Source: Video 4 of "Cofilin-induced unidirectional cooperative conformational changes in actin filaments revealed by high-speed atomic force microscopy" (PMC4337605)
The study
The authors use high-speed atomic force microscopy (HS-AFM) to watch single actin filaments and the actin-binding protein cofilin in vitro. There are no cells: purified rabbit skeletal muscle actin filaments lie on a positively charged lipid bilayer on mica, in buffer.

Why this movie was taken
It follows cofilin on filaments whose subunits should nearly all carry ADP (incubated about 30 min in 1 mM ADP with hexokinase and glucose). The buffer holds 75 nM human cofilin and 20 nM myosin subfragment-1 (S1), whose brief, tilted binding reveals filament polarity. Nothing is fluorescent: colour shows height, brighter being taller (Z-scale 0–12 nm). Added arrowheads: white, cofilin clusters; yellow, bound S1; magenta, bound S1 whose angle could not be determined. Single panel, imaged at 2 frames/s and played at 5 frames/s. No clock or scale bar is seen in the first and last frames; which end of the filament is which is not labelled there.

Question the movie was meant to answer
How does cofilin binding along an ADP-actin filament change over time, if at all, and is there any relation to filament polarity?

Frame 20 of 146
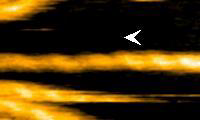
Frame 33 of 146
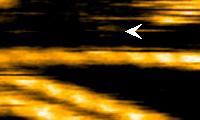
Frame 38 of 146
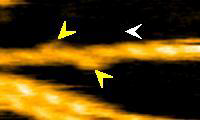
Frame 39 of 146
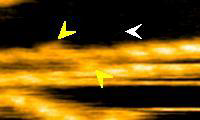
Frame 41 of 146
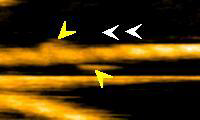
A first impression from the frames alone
A half-helix is short before it becomes tall, so over-twist precedes visible cofilin filling. Frames: the crest beyond the edge is closely spaced in early sharp frames while as low as bare actin. It rises above bare height only from about frame 48. Established: cofilin over-twists actin and binds cooperatively; a shortened bare half-helix next to clusters has been assigned to the pointed side (PMC11296705). Inference: twist passed through actin may prepare the next binding sites. The order of events in time on one segment is the useful part. A few early cofilins adding little height remain an alternative.

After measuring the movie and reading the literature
Actin crests crowd together before growing taller
Next to a growing patch of cofilin, one stretch of actin already has closely spaced crests for about 20 seconds while its far crest is still as low as bare actin, and only then gets taller; the source paper already plots and describes this.

What could not be tested comes first. Nothing here shows whether the short stretch is empty of cofilin, or that its twist causes the next binding. A toy-profile test meant to separate over-twist from partial filling did not do so. The shortening of the half-helix in question was never filmed.

The observation itself holds, for one half-helix. Cofilin makes actin taller and brings its crests closer. Beyond the last tall crest (P4), on the side S1 marks as pointed, lies a low crest (P3). Over frames 4-38 the P3-P4 spacing is 30 px (about 1 nm each), like the cluster's 29 and unlike the 39 farther out, while P3 is as low as its bare neighbour (8.10 and 8.15 nm). P3 then rises about 1 nm at frame 47, with P1 and P2 unchanged. The next interval, P2-P3, shortens at frame 49, together with P3's rise.

Videos 3 and 5 supply the filmed order. In 4 of 4 intervals, on two filaments, spacing shortens before the far crest's main rise; the fourth is marginal. The far crest clearly stayed at bare height through the gap in only 1 of 4: Video 3's P0, for about 27 s. In two others it was already creeping up. Video 3 also contains a control: the same low crest P0 keeps a normal 37 px interval on the barbed-facing side of another tall cluster while its pointed-side interval is 29 px. This argues against a simple bias from a tall neighbour.

The interpretation is therefore partly supported. Crest height reports one point; spacing reports twist over the whole half-helix. Cofilin filling the cluster-side half would shorten the spacing with the far crest still bare, and the raised trough here fits some filling. The paper says the cluster end cannot be placed within a half-helix, and simulations put the structural reach at two or three subunits. The paper's averages, 28.7 against 38.4 nm, favour some real over-twist ahead of the cluster; I put that at 0.55.

None of it is new. Fig 4B plots these heights and spacings for this filament, the text states the order for Video 3, Fig 5 gives the growth direction and Fig 6E draws the model. The same group later measured the lag (PMC11296705). This is a correct rediscovery.

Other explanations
1. Partial filling: cofilin already covers the P4-side half of P3-P4, so the interval is short while crest P3 is empty. For: a toy profile with 16-18 nm covered gives 31-32 px, P3 8.2 nm, trough 7.6-7.9; measured 30.2, 8.10, 7.47; raised trough; far crests creeping up in 2 of 4 repeats. Toy over-twist with 4-12 nm covered also gives 29-31 px, trough 6.9-7.3. Not separated. Against: V3 P0-P1 sits at 29 px for 27 s with P0 bare, and the barbed-facing interval stays normal - though filling only on the pointed side would also be asymmetric. About 0.4 as the main cause here.
2. Scattered early cofilins or one strand leading: raised by the paper. Single cofilin-rods did not change pitch. About 0.2, overlapping rival 1.
3. Crest-position bias beside a tall crest: simulated edge at P4 with normal pitch gives 41-43 px, not shorter; the V3 barbed-facing control is not shortened. About 0.03.
4. Drift, gain or splice: neighbours keep spacing and height in the same frames. Video 3 does jump near frame 52, so only later frames were used. About 0.02.

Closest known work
PMC4337605 (source, opened): same movie, measurement, order and inference. Nothing is left as new.
PMC11296705 (opened): same group, other filaments. Fig 7 and Table 6 report the bare half-helix 'pre-shortening' before the cluster grows, lags about 0-5.5 s; Fig 9 turns lags into growth rates. It goes further than this finding.
PMC7961102 (opened): simulations, citing cryo-EM work I did not open, put the structural reach at 2-3 subunits on the pointed side and 1-2 on the other. This disagrees with over-twist of a whole bare half-helix.

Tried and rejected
A first ridge tracker strayed onto the neighbouring filament and was restricted. Late P2 tracking in Video 4 is patchy beside S1, and its rise was not timed. The crest-plus-trough test between over-twist and partial filling did not separate them. One Video 5 change point (A-B at frame 37, 36.9 to 40.3 px) is a lengthening I took as tracking noise. Toy profiles with 20 nm filled lost crest P3 in the peak finder and were not used. A title search for the abrupt-boundary cryo-EM paper did not return it.

